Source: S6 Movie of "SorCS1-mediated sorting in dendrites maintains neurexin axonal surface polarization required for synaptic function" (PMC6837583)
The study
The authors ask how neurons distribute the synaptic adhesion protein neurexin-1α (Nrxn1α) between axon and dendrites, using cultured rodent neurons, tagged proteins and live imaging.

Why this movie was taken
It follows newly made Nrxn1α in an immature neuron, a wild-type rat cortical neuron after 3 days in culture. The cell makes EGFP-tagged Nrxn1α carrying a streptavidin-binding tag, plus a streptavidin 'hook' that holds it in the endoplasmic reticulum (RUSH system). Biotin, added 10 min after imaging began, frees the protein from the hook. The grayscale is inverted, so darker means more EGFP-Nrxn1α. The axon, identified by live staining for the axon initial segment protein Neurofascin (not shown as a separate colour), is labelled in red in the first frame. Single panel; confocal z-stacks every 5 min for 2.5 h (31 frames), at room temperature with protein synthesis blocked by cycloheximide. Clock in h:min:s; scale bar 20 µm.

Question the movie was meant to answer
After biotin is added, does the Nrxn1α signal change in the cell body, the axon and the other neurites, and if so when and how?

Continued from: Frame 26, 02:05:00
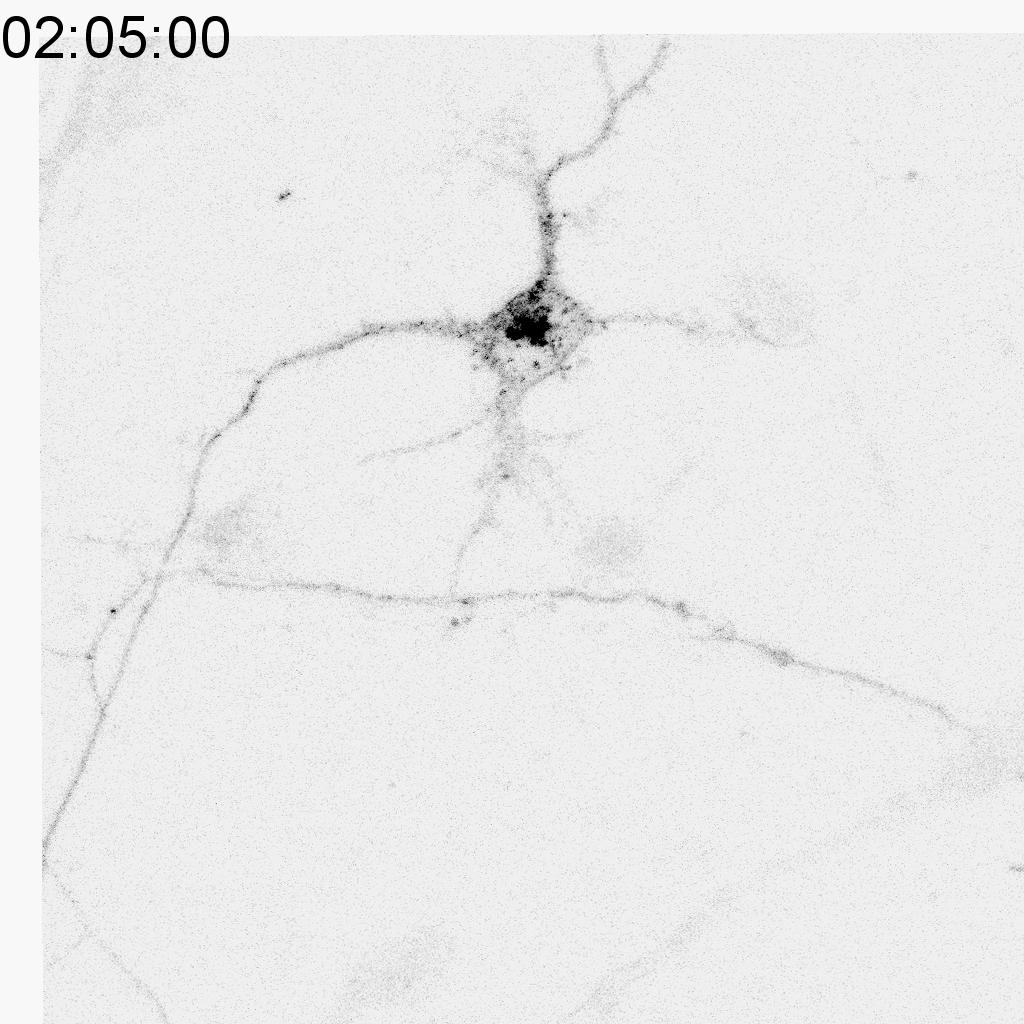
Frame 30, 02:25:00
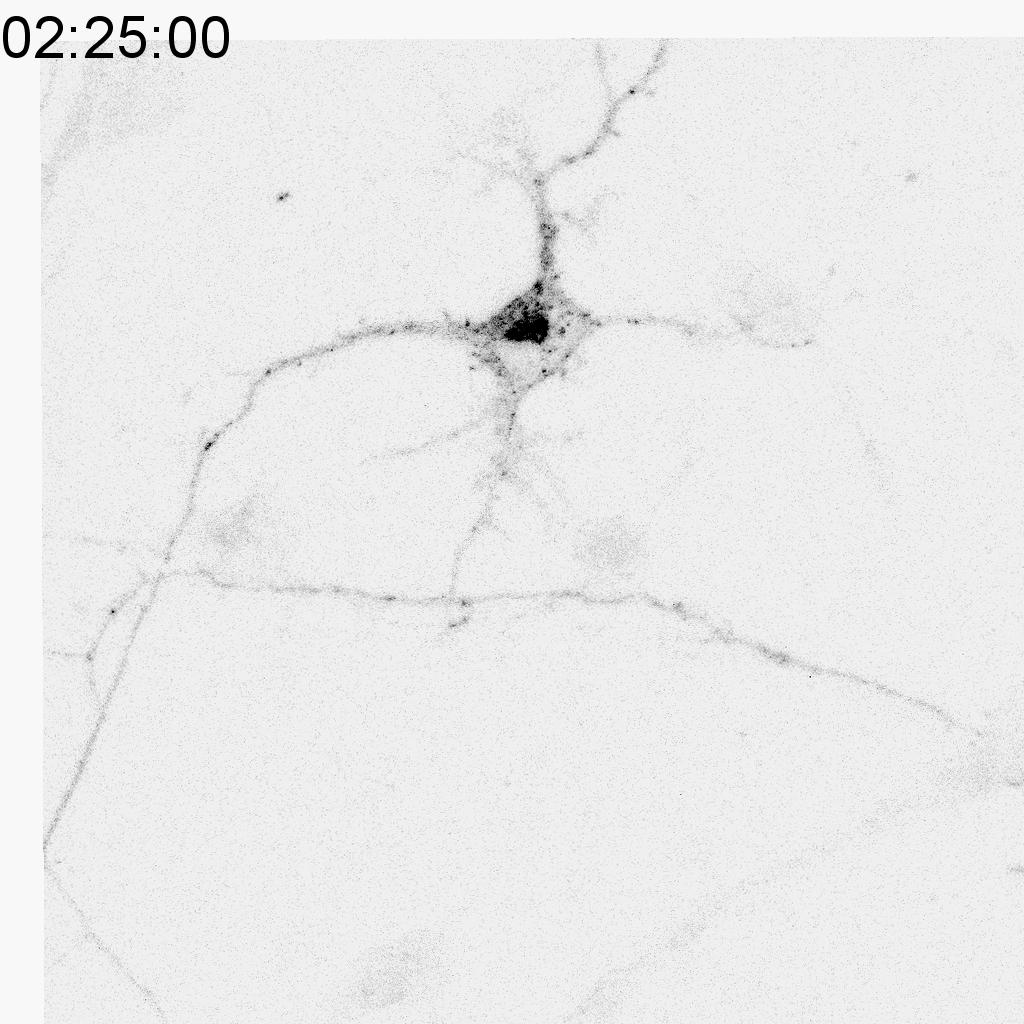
The neuron keeps exporting Nrxn1α in batches, and the axon now shows its clearest sign of outward traffic. The stretch 20–26 µm from the soma stands about a quarter to a third above its pre-release level at 130–140 min, the axon's first sustained gain over baseline there. Farther out, dense spots lie before the first bend at 135 min, one sits past it at 140 min, and a strong cluster reaches the next bend at 145 min. That order fits carriers advancing along axonal microtubules, though 5 min sampling cannot prove it is the same batch. The distal axon still shows no sustained rise.

Other neurites still receive protein. In the lower neurite, several puncta spread along the branching region and thin branch at 135 min and largely disappear by 145 min, when new ones line its base. The neurite opposite the axon gains spots along its shaft and near its tip, and one appears far along the upper neurite. These are passing puncta: the thick trunks themselves stay paler than before release.

In the soma, the lobed Golgi-like core becomes a compact wedge, with the grainy field still filling the space between it and the bases of the axon and upper neurite. Puncta over the nucleus thin by 145 min while others line the cell edge, perhaps carriers or endosomes near the membrane. The core remains saturated, so export is incomplete.

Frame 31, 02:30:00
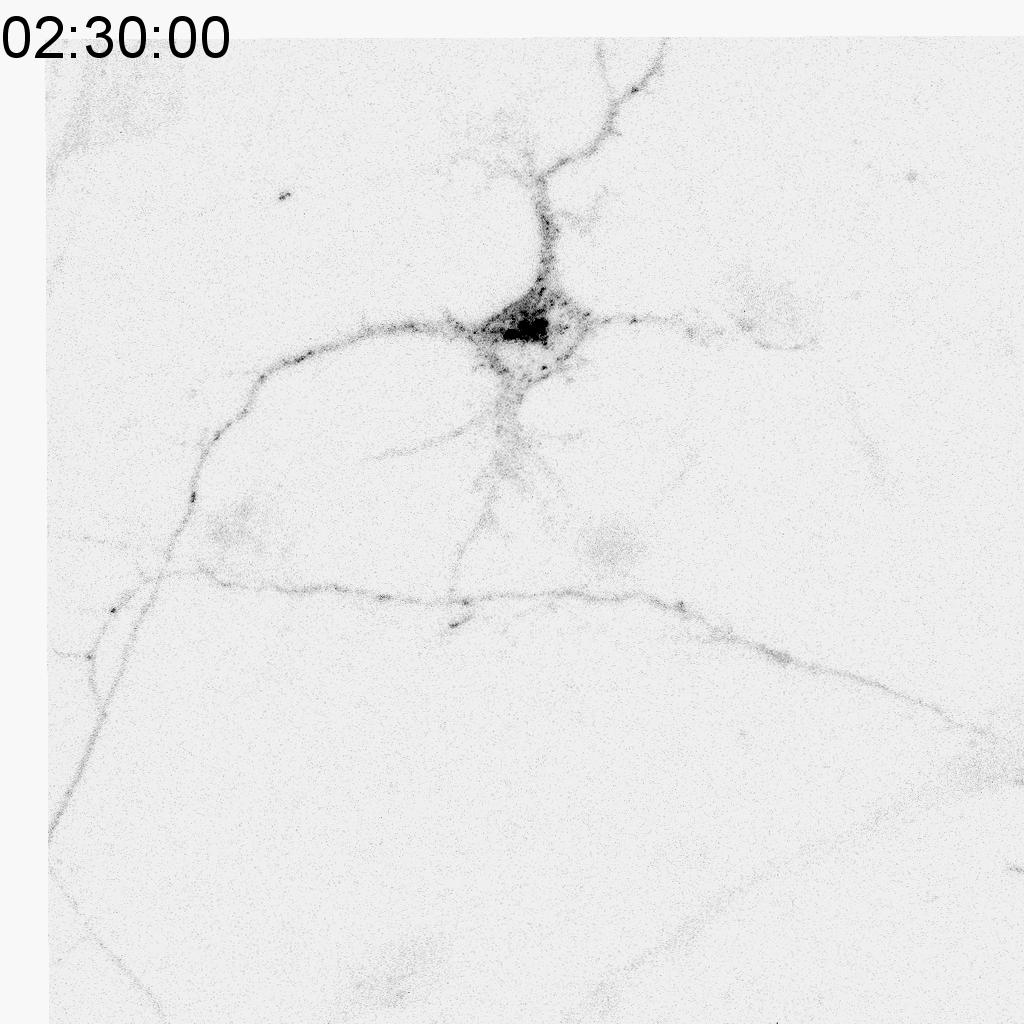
The neuron is still sending Nrxn1α down the axon in batches. The cluster at the axon's second bend fades to weaker spots, while a compact dense spot appears about half a soma's width farther out. A new dense stretch also forms before the first bend. This extends the outward sequence seen from 135 min, but so short a net advance in 5 min is far below typical motor speeds, so the carriers probably pause often or are not all the same ones.

The lower neurite loses the puncta lining its base, another passing pulse, whereas the upper neurite and the one opposite the axon keep theirs. The Golgi-like core turns from a wedge into a blockier, lobed body and remains saturated.

By 140 min after biotin, Nrxn1α has gone from ER to probable Golgi to puncta in every type of neurite. Axonal traffic emerges late and gradually, and the distal axon shows no sustained rise. Without surface labelling, direct sorting and transport through dendritic endosomes both remain possible.

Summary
A neuron sends membrane proteins from the endoplasmic reticulum (ER) through the Golgi, then out in motor-driven carriers to its surface and neurites. Here the hook held Nrxn1α in the ER around the nucleus and, faintly, in the neurites until biotin at 10 min. For the next 20 min the soma only continued a slow fading that had begun before biotin. At 35 min the pool turned grainy, and by 40–45 min it had condensed into a lobed, probably Golgi, body as the nuclear rim, the thick neurites and the proximal axon lost signal.

From about 50–65 min puncta multiplied in the soma and appeared in every non-axonal neurite, including the far branch of the upper one. The axon, drained to roughly half to two-thirds of its pre-release level 10–30 µm from the soma, began to refill at its base by 85 min. Sparse spots passed its first bend at 95–100 min, the stretch before the bend regained its earlier level at 120–125 min and exceeded it at 130–140 min, and clusters reached the second bend and beyond at 145–150 min. The distal axon never rose in a sustained way, and the Golgi-like core was still saturated at the end.

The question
Partly answered. The signal does change after biotin. In the soma, diffuse ER-like signal (0–30 min) becomes a compact body (40–45 min) surrounded by puncta that are most numerous from about 70 min. The axon first falls (45–65 min), then recovers from its base (85 min) and fills outward (120–150 min). The lower neurite loses about two-thirds of its trunk signal and receives only brief pulses. The upper trunk loses about a quarter to a third, some of it to bleaching, but its outer branch and the neurite opposite the axon rise above their starting level at 55–85 min.

Nrxn1α thus enters both axon and other neurites. Net gains appear in other neurites about an hour before they appear in the axon, and by the end the axon near the soma has gained while the thick trunks have not. The study's older (8 days in culture) neuron behaves alike: its axon near the soma dips, then exceeds its start from about 100 min, while its main dendrite stays low. Punctate axonal signal at 45 min means a few carriers could have entered early. Saturation, 5 min sampling, one cell and no surface label leave amounts, direction and route unresolved.

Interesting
1. The Golgi-like core stays dense 140 min after release while changing shape (125–150 min). Export may be rate-limiting, or room temperature may slow it; recycling protein could also gather there. I am fairly sure of the persistence, not the cause. Test with a Golgi marker, unsaturated imaging and 37 °C.

2. Protein shows up in other neurites (55–85 min) well before the axon gains (120–140 min). Dendritic endosomes might pass it on to the axon: for neurexin-1β, loss of the endosomal sorting receptor SorCS1 misroutes it to the dendritic surface (reported in PMC9880023). Slow direct export to the axon would look the same. Fairly sure of the delay, unsure of the cause. Test by blocking endocytosis and labelling surface protein during release.

3. Fine protrusions at the axon base, on the soma and on the upper neurite carry signal from about 55–60 min and more strongly later, but are not evident at 0 min. Surface Nrxn1α may now reveal existing filopodia, or new ones may have grown. Low confidence. Test with a membrane marker, live anti-GFP surface labelling (if the tag is extracellular) and a no-biotin control.

